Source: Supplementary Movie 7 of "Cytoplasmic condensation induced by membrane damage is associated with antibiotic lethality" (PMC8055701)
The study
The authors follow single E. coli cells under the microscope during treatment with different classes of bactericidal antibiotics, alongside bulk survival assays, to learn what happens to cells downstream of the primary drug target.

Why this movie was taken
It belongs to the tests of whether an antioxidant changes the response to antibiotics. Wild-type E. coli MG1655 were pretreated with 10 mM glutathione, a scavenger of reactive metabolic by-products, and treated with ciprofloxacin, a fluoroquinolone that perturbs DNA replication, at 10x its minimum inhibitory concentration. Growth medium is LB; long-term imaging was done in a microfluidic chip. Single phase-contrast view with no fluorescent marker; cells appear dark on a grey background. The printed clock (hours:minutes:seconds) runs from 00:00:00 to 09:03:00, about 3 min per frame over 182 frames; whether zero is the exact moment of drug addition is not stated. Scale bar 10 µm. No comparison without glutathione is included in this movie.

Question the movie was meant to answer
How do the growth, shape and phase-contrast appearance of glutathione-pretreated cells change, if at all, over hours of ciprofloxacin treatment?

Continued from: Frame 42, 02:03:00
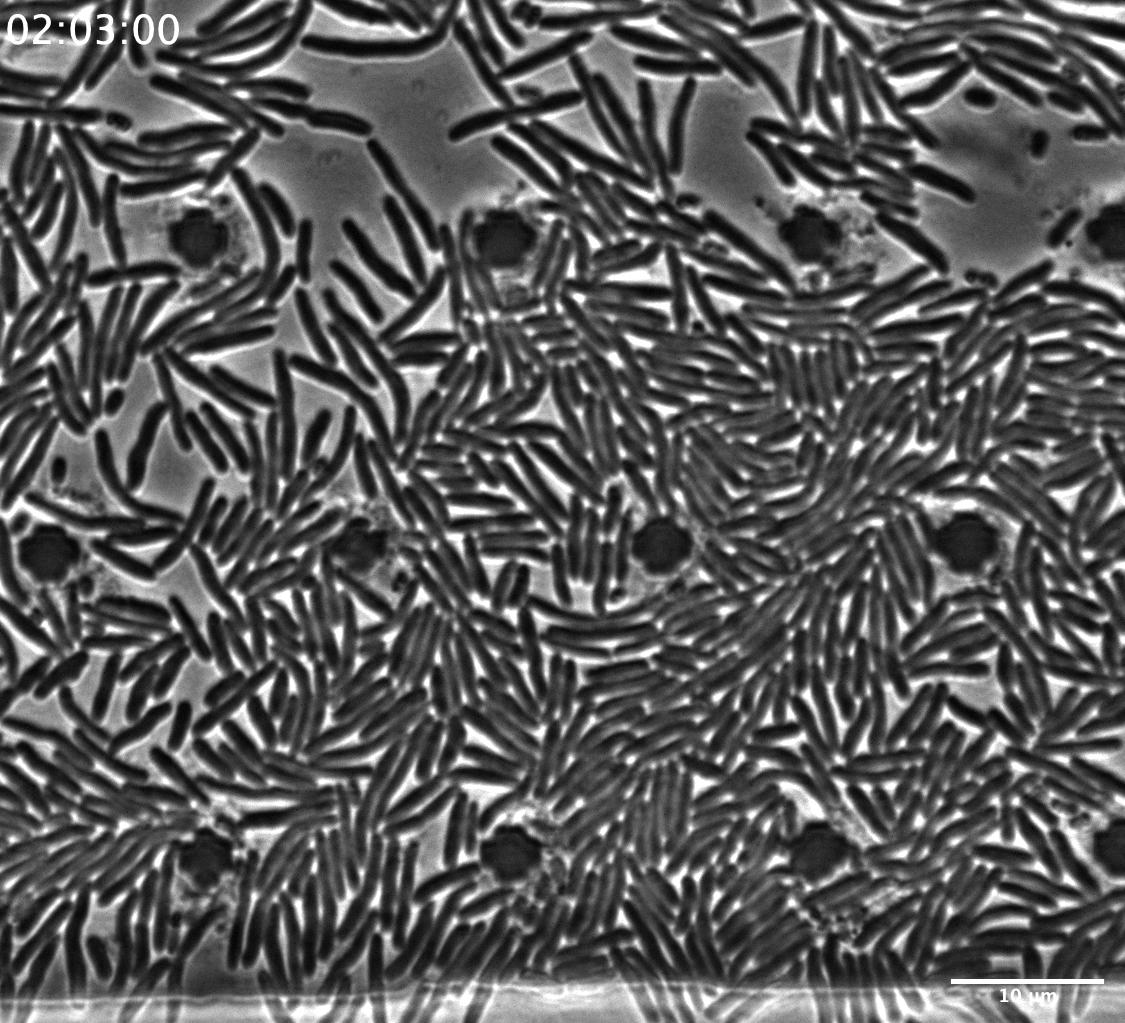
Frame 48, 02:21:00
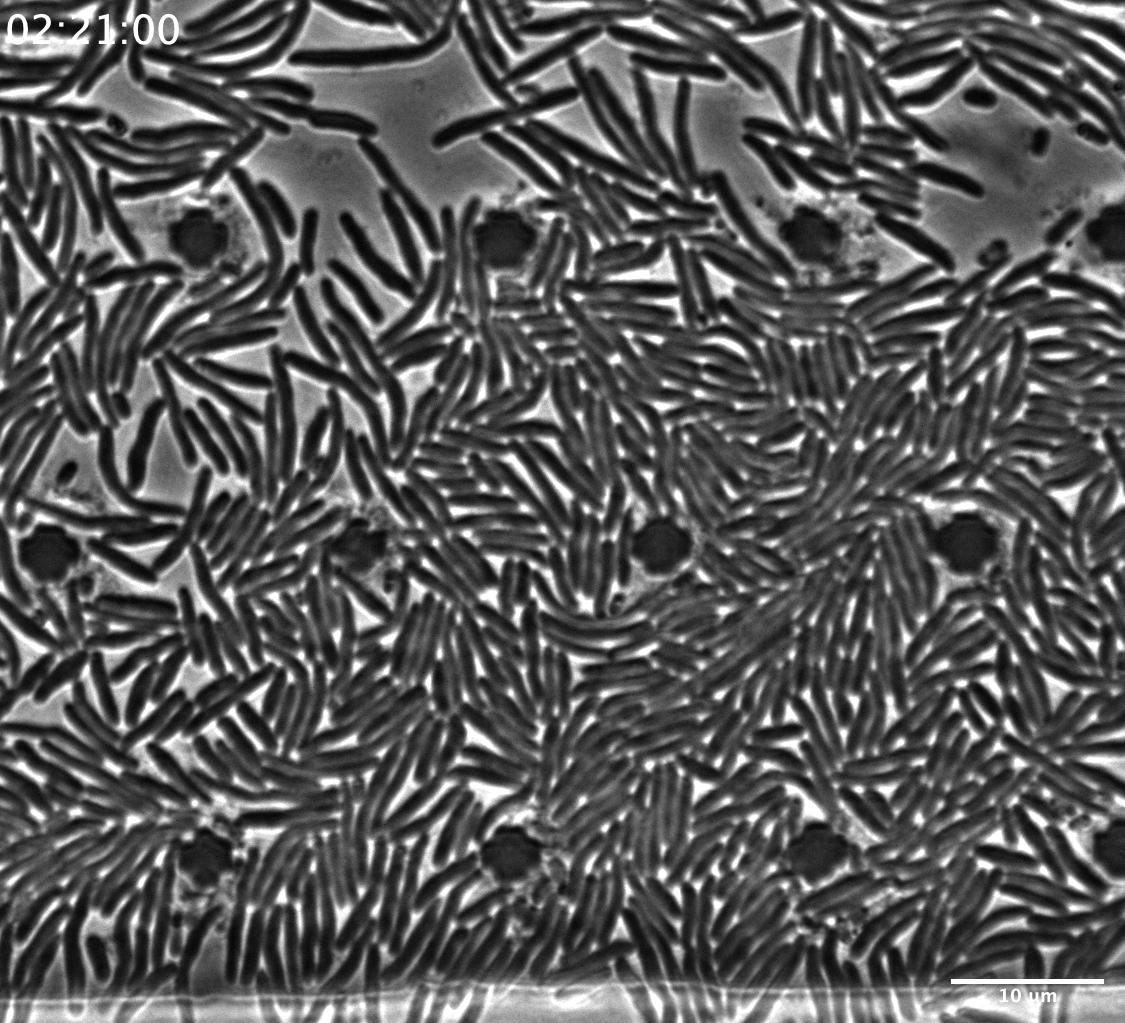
The cells continue the slow elongation of the last half hour with no clear new round of division, so filamentation is advancing gradually. A rod standing in the open space between the upper-left and upper-middle pillars grows from about 8.3 to 9.1 µm, a gain of about 10%, and the shallow waist near its middle does not deepen into a septum. Lengths of this order, about twice those of the rods near the hour mark, make an ordinary division delay less likely and fit SulA restraining FtsZ, although this remains inferred. The lone rod of the central gap is now pressed into a curved stack with its neighbours, which hides its ends, so its length can no longer be followed.

Growth is uneven: the constricted pair in the left-hand open area gains only a few percent, and the 2-µm body near the upper-right edge barely changes. Cells probably differ in DNA damage or in how far they can sustain protein and wall synthesis, but local crowding could contribute. Elongation still pushes a rod's tip into the open space beside an upper pillar and tightens the remaining gaps. Isolated cells stay evenly phase-dark, so slower growth still precedes any visible wave of lysis.

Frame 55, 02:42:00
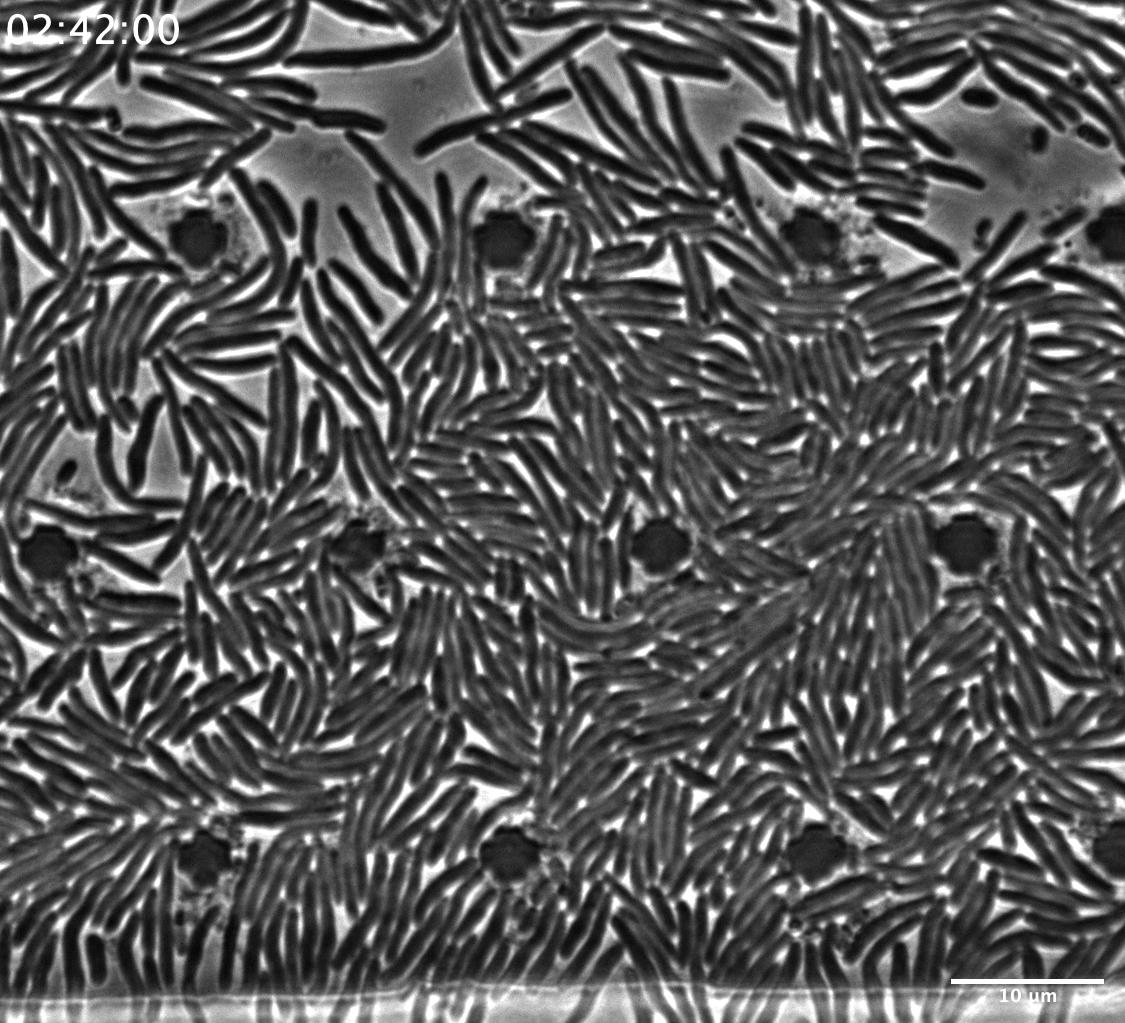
The cells are still elongating without an obvious new round of division, so slow filamentation continues rather than giving way to arrest or lysis. The rod standing in the open space between the upper-left and upper-middle pillars gains about 7%, to roughly 9.7 µm, with no new constriction, although a thin internal septum could be missed in phase contrast. The thick, constricted pair in the left-hand open area remains joined and lengthens only slightly.

One apparently dormant cell is starting to grow. The short body near the upper-right edge, about 2 µm long for the first two hours, now reaches about 2.4 µm. It may be leaving a lag late, so the medium around it can still feed growth while older filaments slow.

Growth inside the packed groups still generates enough force to move cells. Rods beside the upper-middle pillar advance their tips by up to about 2 µm into the gap, more than their own growth would readily explain. A rod near the upper-right pillar also swings and slides into open space. Continued growth and dark, intact-looking cells suggest that energy supply, wall synthesis and the envelope still function, while SulA probably restrains FtsZ. Whether glutathione helps preserve this state cannot be judged here.

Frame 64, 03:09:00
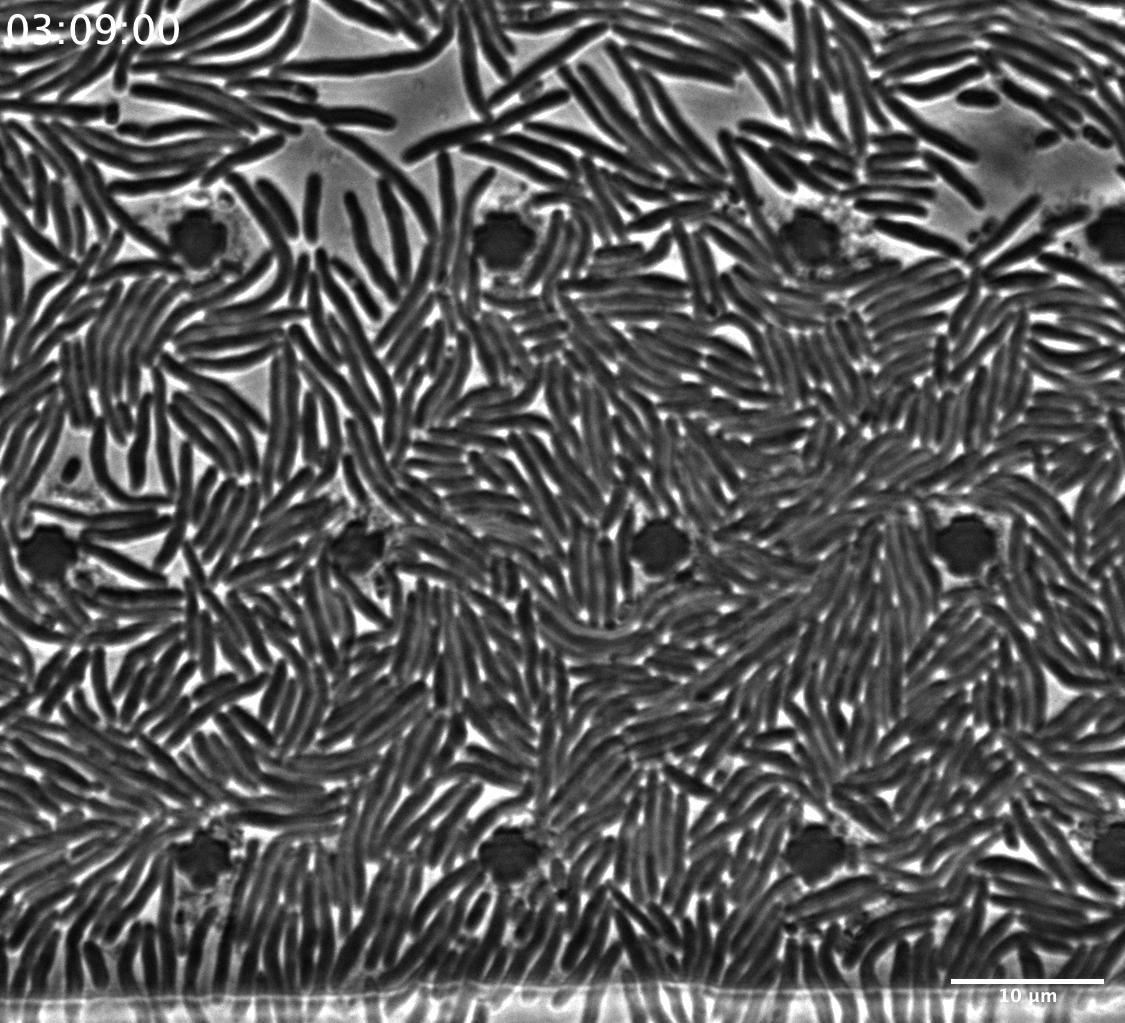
The cells are still elongating with no clear new round of division, and the first of them abruptly loses the even density of its cytoplasm. Below the gap between the upper-left and upper-middle pillars, a rod that is whole and dark at 02:57 is split by 03:09 into two dark stretches with a pale gap between them. A change this quick is faster than ordinary septation and growing apart would allow, and suggests that cytoplasm has pulled back inside the cell, perhaps after a membrane failure, though one cell cannot show the cause.

Its neighbours go on growing at different paces. The long rod above it reaches about 10.7 µm, up about 10% in 27 minutes and still smooth-sided, while another exposed rod beside it gains only a few percent from about 7.4 µm. Wall synthesis therefore still has precursors and energy, as expected if SulA restrains FtsZ but not growth. The short body near the upper-right edge grows again, from about 2.4 to 2.7 µm.

A short rod below the gap slides nearly 2 µm into open space with little lengthening, so its growing neighbours are probably pushing it. The long rod beside the upper-middle pillar advances its tip by 1–1.5 µm, and packed cells narrow the left-hand open area around the constricted pair, which stays joined. Most isolated rods remain phase-dark, with no wave of lysis.

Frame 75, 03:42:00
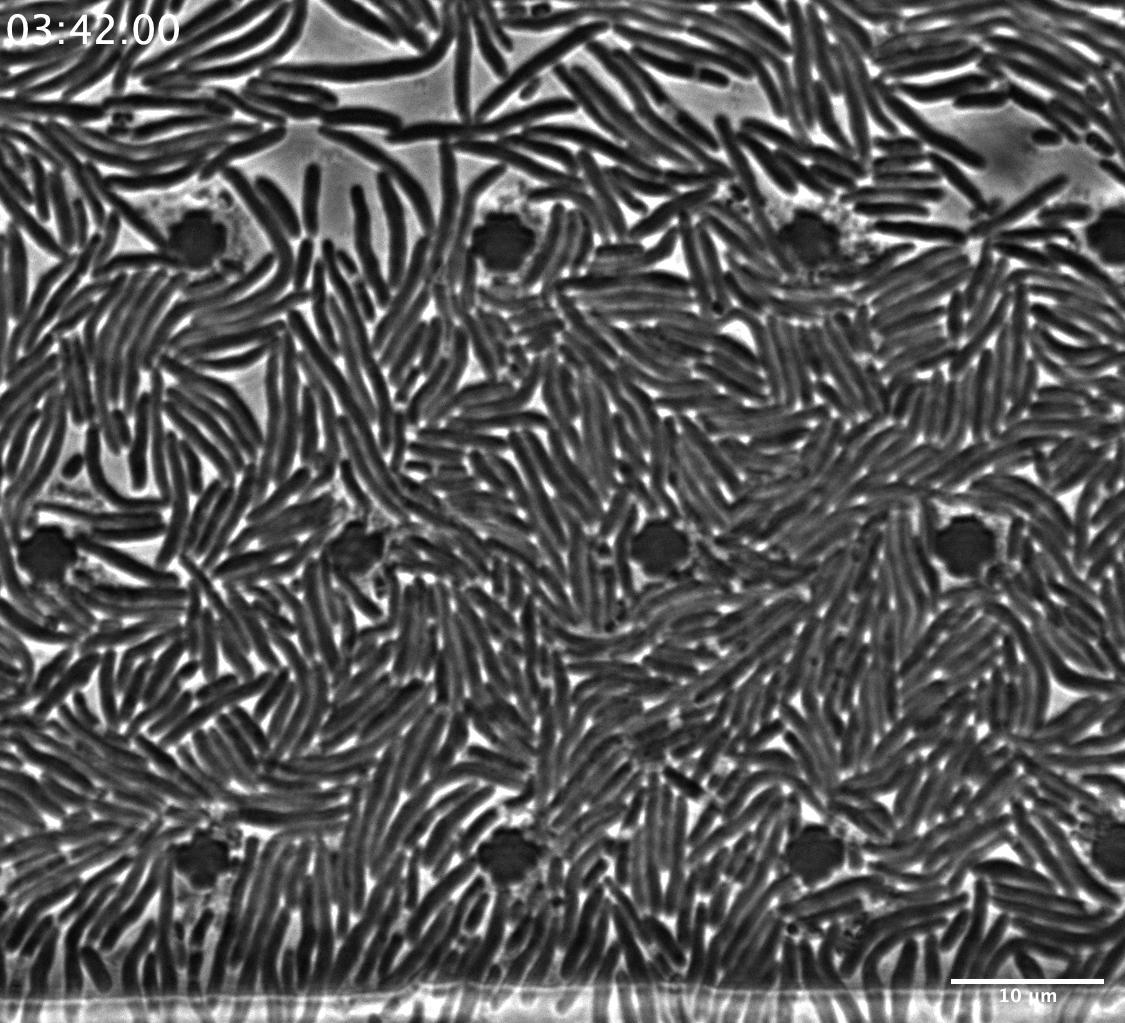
Some cells stop elongating while others continue, and a minority lose the uniform density of their cytoplasm in sudden single-cell events. The long rod between the upper-left and upper-middle pillars barely grows, from about 10.7 to 10.9 µm, yet the exposed rod beside it lengthens from about 7.5 to 8 µm. The short body near the upper-right edge grows from about 2.7 to 3.6 µm, a cell late to start rather than a dead one. Growth arrest is thus not shared by the whole field, which argues against general nutrient exhaustion.

The rod that split earlier keeps its pale gap, so the change is lasting. Near the upper edge, a filament that is evenly dark at 03:36 has a pale band between two dark stretches by 03:39, and similar bands appear in scattered cells elsewhere. A low-density gap that opens within 3 minutes inside a rod-shaped outline is too fast for septation; it suggests that membrane failure lets water and solutes leak out and the cytoplasm contract, which phase contrast cannot prove.

Much of the remaining movement is rods swinging or sliding; one beside the upper-middle pillar turns until it meets its neighbour tip to tip, probably pushed by growth behind it. Most cells stay evenly dark. Glutathione has not kept every cell uniform, but whether it delays the change cannot be judged here.

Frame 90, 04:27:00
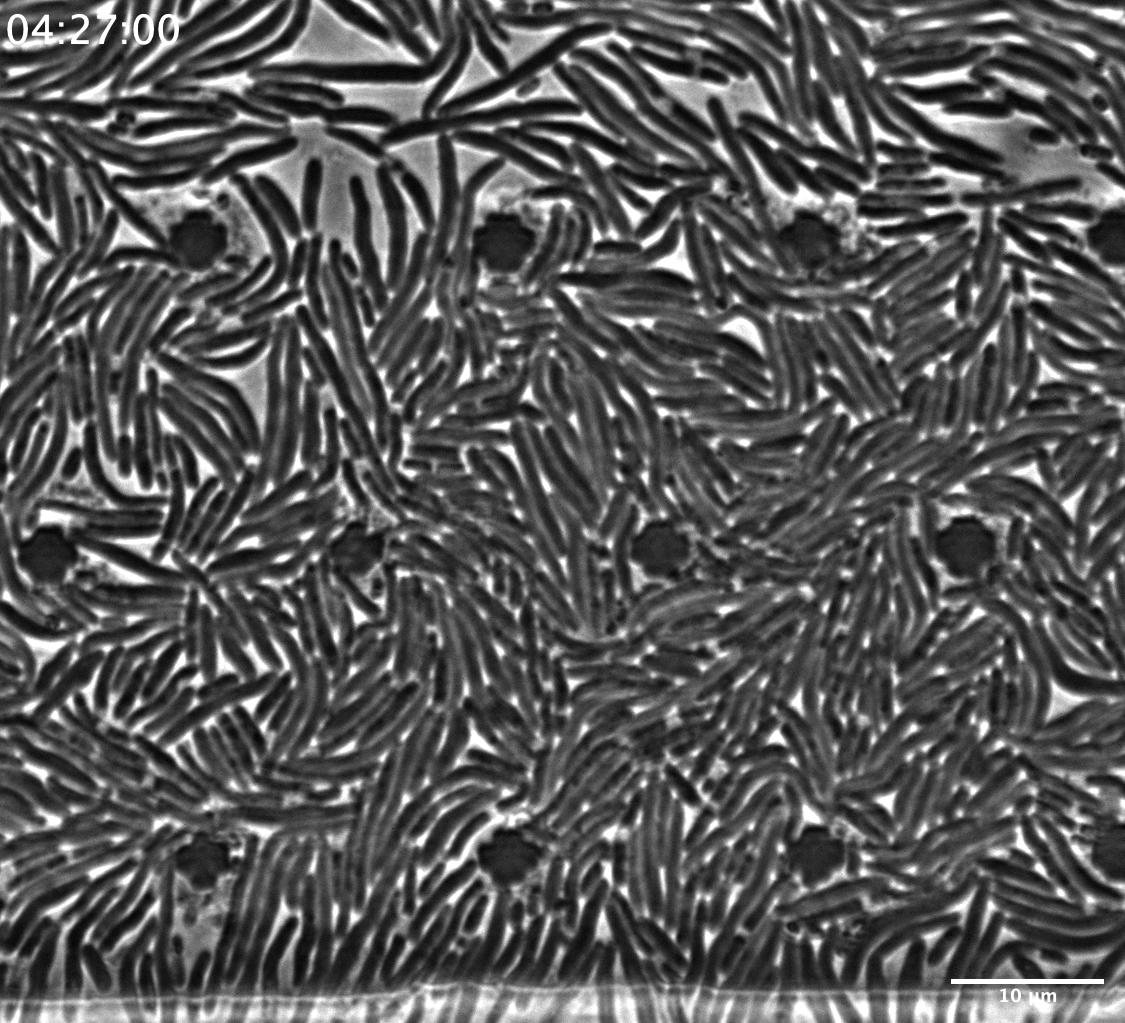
The cells are separating into two fates: some collapse internally from one moment to the next, while others keep slowly building wall. The long rod between the upper-left and upper-middle pillars is continuous and dark at 04:12; by 04:15 a pale gap has opened near its middle, with a small dark remnant left inside and a shorter, rounded dark block below. This is probably cytoplasm contracting after a sudden membrane failure, although the membrane itself is not seen. More rods in the packed areas also show pale bands, and some of these may be late septa or abutting ends.

Beside the collapsed cell, an exposed smooth rod lengthens from about 8 to 9 µm over the 45 minutes, and its other neighbour gains about 5%. The once-dormant body near the upper-right edge reaches about 4.7 µm from 3.6. Growth is slow but has not ended, so damaged DNA does not stop biosynthesis equally in all cells.

Below the lower-left pillar a rod already split by pale bands shifts abruptly: between 03:54 and 03:57 a dark cell drops about 2.5 µm toward the chamber wall, leaving a pale space. The segment beneath it may have burst or been squeezed out under the wall. Near the upper-right pillar, rods swing toward their neighbours as the pack grows or relaxes.

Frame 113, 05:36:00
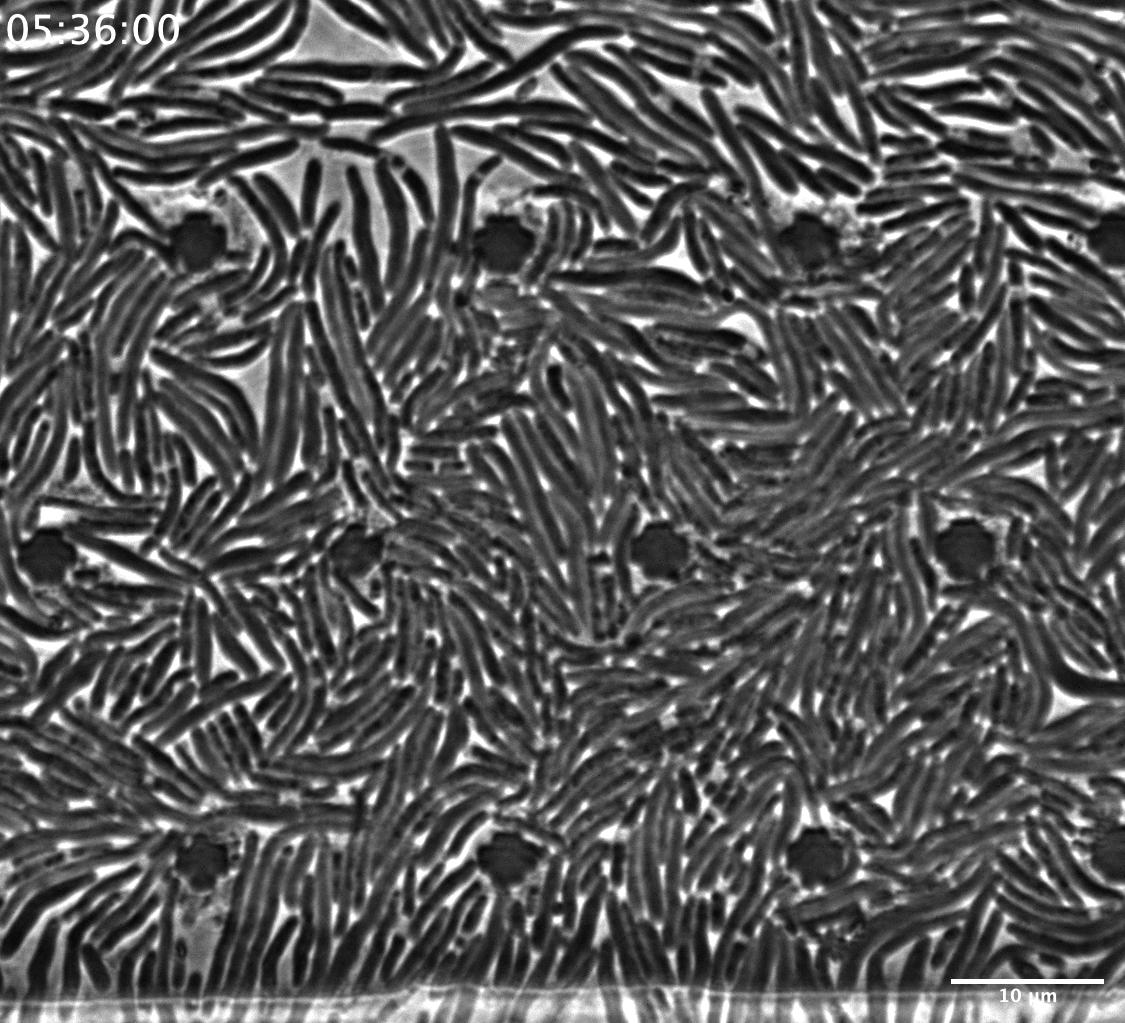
The loss of uniform cytoplasm keeps spreading cell by cell, each time abruptly, while some smooth filaments still grow. Near the upper edge, a long, thick filament that is evenly dark at 04:51 has a pale band across it by 04:54, and the band sharpens and stays. Next to the small triangular gap in the upper centre-right, a rod's end turns patchy within about ten minutes, between roughly 05:00 and 05:09. Many cells in the lower centre look speckled. Cytoplasm is probably condensing away from parts of the envelope as membranes fail, while the stiff wall keeps the rod shape. Ciprofloxacin also compacts nucleoids in other work (PMC12462666), which could add to the pattern but would not by itself empty a band of the cell.

Between the upper-left and upper-middle pillars, neighbouring rods part company. One lengthens from about 9 to 9.7 µm and widens by roughly 5%; a short rod in the same gap stops growing and narrows by nearly 10%. Because they share the same surroundings, the difference probably lies in the cells, perhaps in damage, repair or turgor.

The once-dormant body near the upper-right edge passes 5 µm by 05:00, and cells slide into the open space there, largely closing it. A growing pack may push them, though flow could help. Many cells remain evenly dark.

